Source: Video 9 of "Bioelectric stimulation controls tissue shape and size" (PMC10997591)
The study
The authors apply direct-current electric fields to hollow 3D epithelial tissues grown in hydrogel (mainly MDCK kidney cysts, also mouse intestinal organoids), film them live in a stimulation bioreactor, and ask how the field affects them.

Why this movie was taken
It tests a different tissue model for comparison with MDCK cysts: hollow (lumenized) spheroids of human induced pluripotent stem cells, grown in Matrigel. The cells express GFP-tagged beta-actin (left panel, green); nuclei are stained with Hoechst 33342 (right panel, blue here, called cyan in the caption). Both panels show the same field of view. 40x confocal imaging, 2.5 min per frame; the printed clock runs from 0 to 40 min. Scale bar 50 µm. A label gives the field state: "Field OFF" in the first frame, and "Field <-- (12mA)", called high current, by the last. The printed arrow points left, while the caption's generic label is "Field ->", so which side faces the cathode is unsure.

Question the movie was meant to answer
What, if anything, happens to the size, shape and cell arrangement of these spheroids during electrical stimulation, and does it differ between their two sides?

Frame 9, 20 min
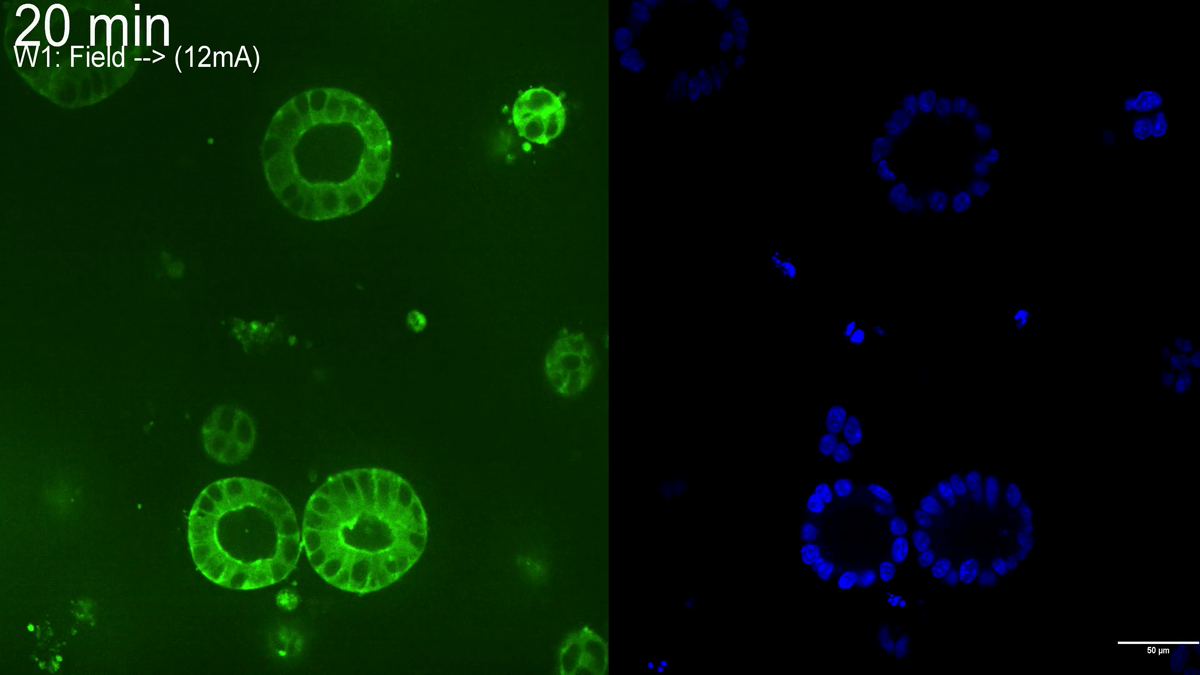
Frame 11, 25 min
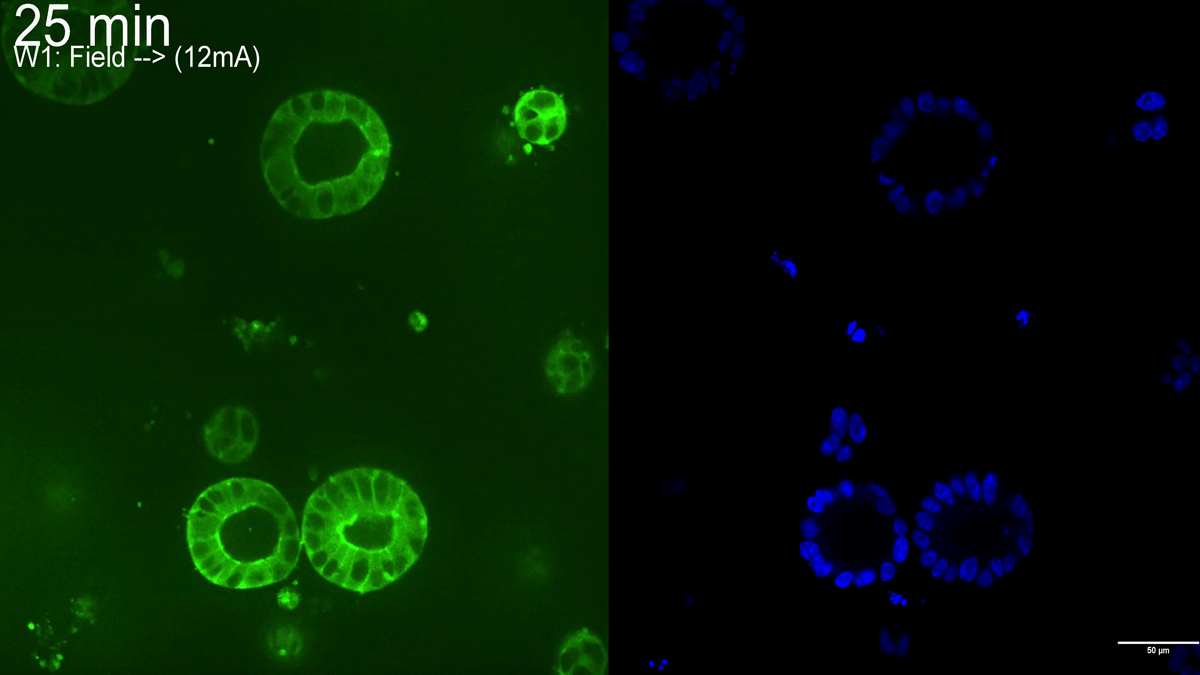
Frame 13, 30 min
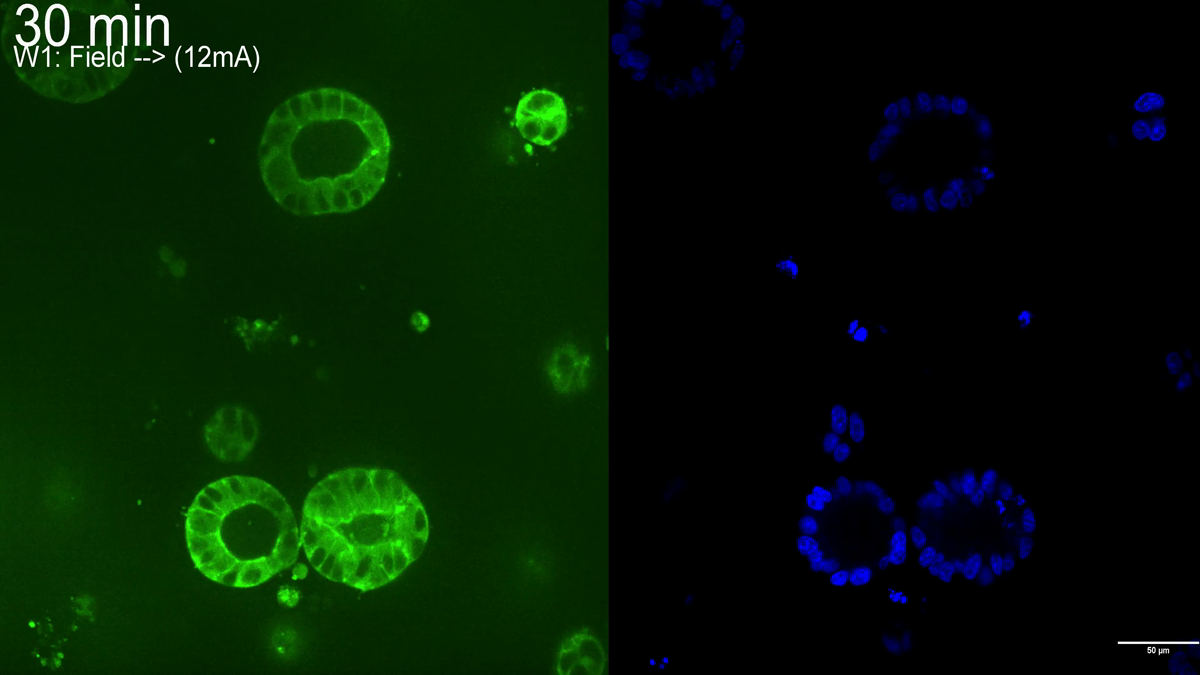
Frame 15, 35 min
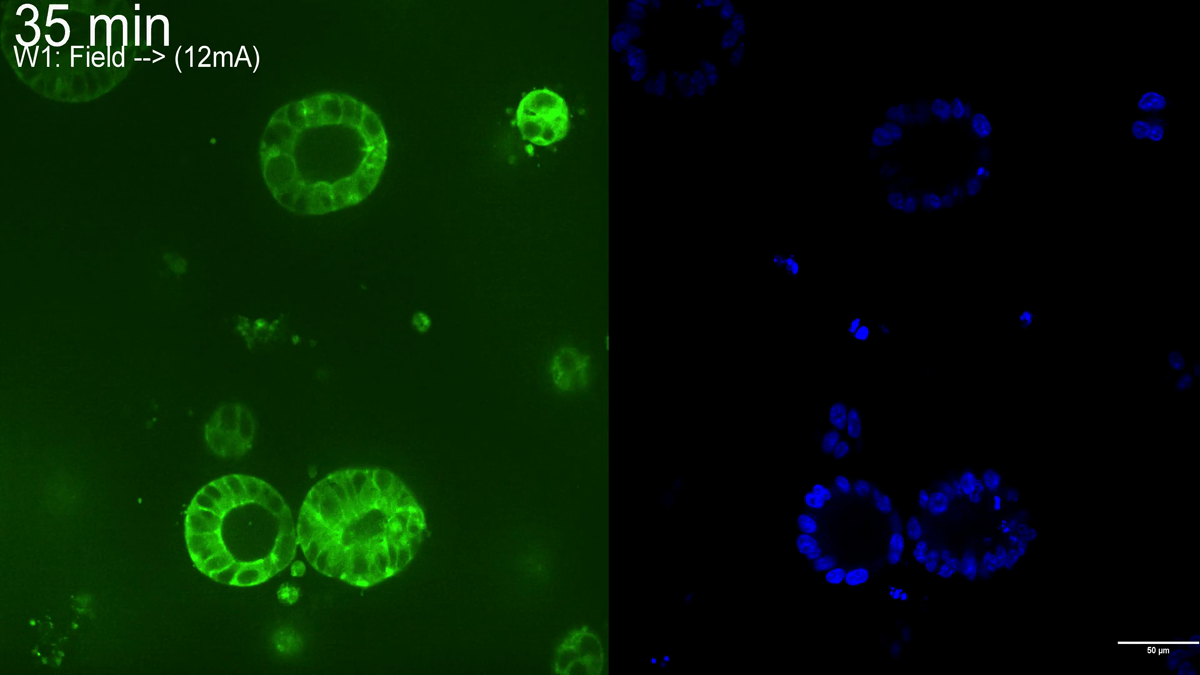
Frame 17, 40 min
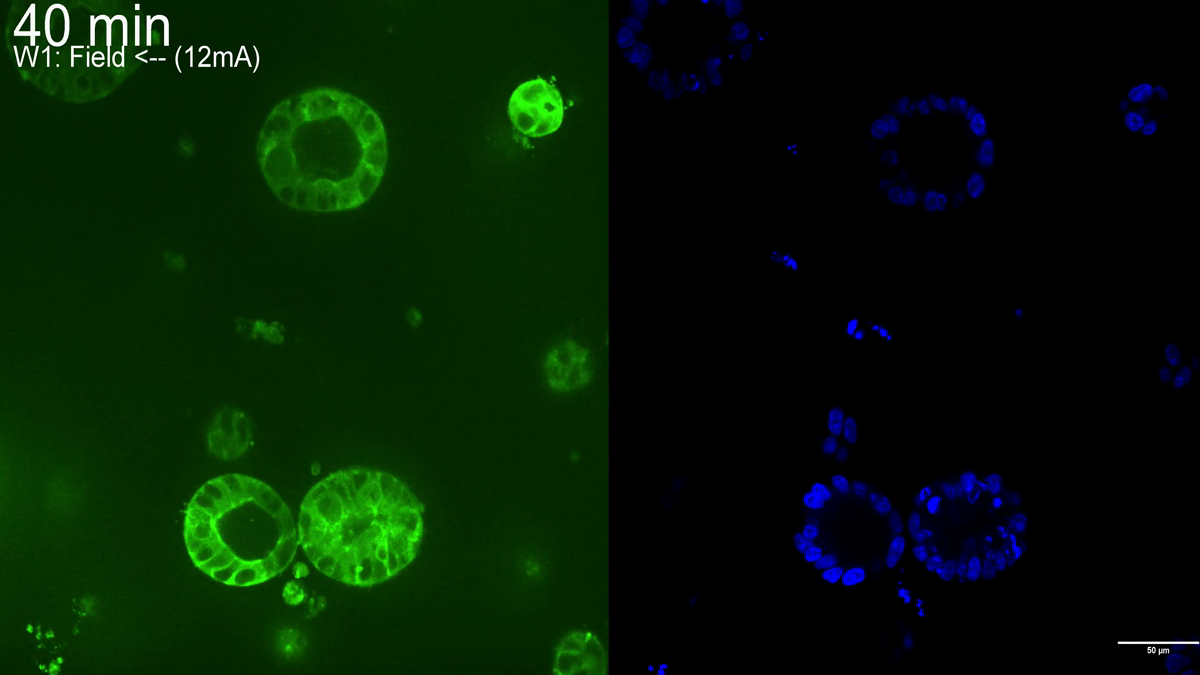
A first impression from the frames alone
The lumen abruptly becomes a pointed slit and then nearly disappears while outer diameter holds. Seen: within one interval at about 27 min the lumen draws into actin-rich points, then becomes irregular and narrows to a small patch by 40 min, with no outer shrinkage. Inference: cells bulge or enter the lumen, or fluid leaks as cells swell inward. A lumen with little internal pressure could be filled without bursting. This spheroid began with the thickest wall, smallest lumen and internal actin-positive material, which could make it vulnerable. Section change probably contributes at 40 min.

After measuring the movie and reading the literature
Stem-cell sphere's cavity collapses as wall nuclei fragment
In one of three large hollow stem-cell spheres filmed under current, the cavity nearly vanished over about 13 minutes, starting where nuclei in one part of the wall began to break up, which looks like local cell death; whether the current caused it is untested.

What cannot be decided comes first. There is no unstimulated hiPSC movie, death dye, luminal tracer or second plane, so this movie cannot show that the current caused the event or that the cells died by apoptosis. Everything below rests on one of three large spheroids in one field.

The observation itself stands. In the right member of the pair the lumen becomes pointed at frame 12 and nearly disappears by frame 17. Dark area falls from 876 to 85 px between frames 11 and 17, and the lumen's grey level rises from 0.61 to 1.07 of the wall. Outer diameter holds at 125-126 px to frame 14, then slips to 121. Both neighbours keep their lumens. It was not wholly abrupt: the lumen had been flattening since soon after field onset, aspect ratio 1.14 to 1.47.

A section change is unlikely to be the main reason: focus jumped at frames 4-5, but over frames 11-16 the adjoining spheroid is steady. Frame 17 is less safe.

The first reader missed the nuclei. At frame 12 a nucleus at upper right breaks into bright pieces where apical actin is drawn to a point. Hoechst granularity there goes 0.16, 0.29, 0.36, 0.46 over frames 11-14, and the right sector follows. By frame 15 the right wall is a disordered, actin-bright mass. The best reading is therefore local death-like breakdown with cells or debris entering the lumen. Order is unresolved, since pointing and first fragment share one frame, and the earlier flattening happened with intact-looking nuclei.

Evidence against a general or strictly right-sided effect: the left neighbour is spared; the top spheroid has a fragmented nucleus on its right wall but keeps its lumen, its granularity stays near its early range, and it also has a condensed nucleus at lower left at frame 10. The paper's own example keeps an open lumen after 90 min at 12 mA.

The paper does not report the event. It uses this movie for cathode-side thinning and tests death in MDCK cysts; its hiPSC plot is outer area from one experiment, which would miss an internal collapse. Nearest opened work is collapse of mouse epiblast-model lumens on injection; pluripotent cells' low death threshold is known. What is left as new is small: one field-exposed human spheroid losing its lumen with wall-nucleus fragmentation. It cautions against reading late frames as healthy tissue, without overturning the thinning claim. Decisive test: matched spheroids with and without current, with death dye, luminal dextran and z-stacks.

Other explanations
1. Focal-plane change or rolling alone: about 10%. For: real section jump at frames 4-5 (neighbour correlation 0.75) and a field-label change at frame 17; the collapsing spheroid's own correlation falls to 0.85-0.90, which either deformation or a section change would give. Against: over frames 11-16 the neighbour's lumen is constant and its correlation 0.91-0.95, the nuclear ring persists and nuclei fragment.
2. Live cells bulging, swelling, contracting, or a fluid leak without death: about 15% as sole cause. For: flattening in frames 5-11 with intact-looking nuclei and elongating cells. Against as sole cause: nuclear fragmentation in the same sector and frame as the abrupt step.
3. Mitotic clustering or other: about 5%. Rounded GFP-filled cells occur; persistent multi-piece nuclei argue against.
Within the death reading, Hoechst plus light, or culture decline, as trigger: as likely as current (about 45-55%). For: debris and dying clusters exist before the field. Against: onset in one sector; but one sector in one spheroid is weak evidence.
4. Small lumen and thick wall as predisposition: compatible; n=1 of 3, not testable.

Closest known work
PMC10997591 (source, opened): same movie; reports right-side thinning and no inflation. Left over: lumen loss with nuclear fragmentation in 1 of 3 spheroids.
PMC12238380 (opened, passages): nearest result on lumen fragility; on fluid injection, mouse epiblast-model structures collapsed. Same: fragile epiblast-like lumen. Differs: mouse, injection, no field, no nuclear breakdown described in the passages read.
PMC2223507 (opened, passages): DC field on solid prostate tumour spheroids; cathode-facing side depolarizes; no field-induced death below 2000 V/m for 60 s. Same: side-specific electrical effect. Differs: no lumen, 60 s. Its threshold, above the ~1000 V/m given for MDCK high current, counts against direct electrical killing, though the exposure here is far longer.
PMC6411485 (opened, passages): human pluripotent cells readily undergo apoptosis after mitotic stress, within about 5 h. Same: low death threshold. Differs: no lumen or field, slower.
PMC2362375 (abstract only): DC field raises reactive oxygen species in tumour spheroids. PMC11323070 could not be opened.

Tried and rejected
Rim watershed area for the lumen: stayed 1700-2100 px (1921 at frame 11, 2117 at 14, 1770 at 17) while the dark lumen vanished; this measurement went against the finding and was set aside because the contour followed bright tissue. First threshold confused nuclei with lumen. Dark-area method failed at frames 14-16. Left neighbour's right-half Hoechst granularity also drifts 0.236 (frame 12) to 0.275 (16) without collapse, so small rises are not specific. The small-bright-object count is noisy (left half of the collapsing spheroid had 12 at frame 5, before any collapse). MDCK granularity shows no progressive right-side rise (0.037-0.045; 0.067-0.088), but pixel scale differs. Wall thickness: measured only in the top spheroid; right 41 (frame 4), 33 (8), 31.5 (16), 36.5 px (17), left 27, 34, 38, 39; the change straddles the frame 4-5 section jump, so it is not clean proof of thinning. Drift about 9 px left, mostly by frame 7. EthD movie viewed as six sampled frames, not quantified.

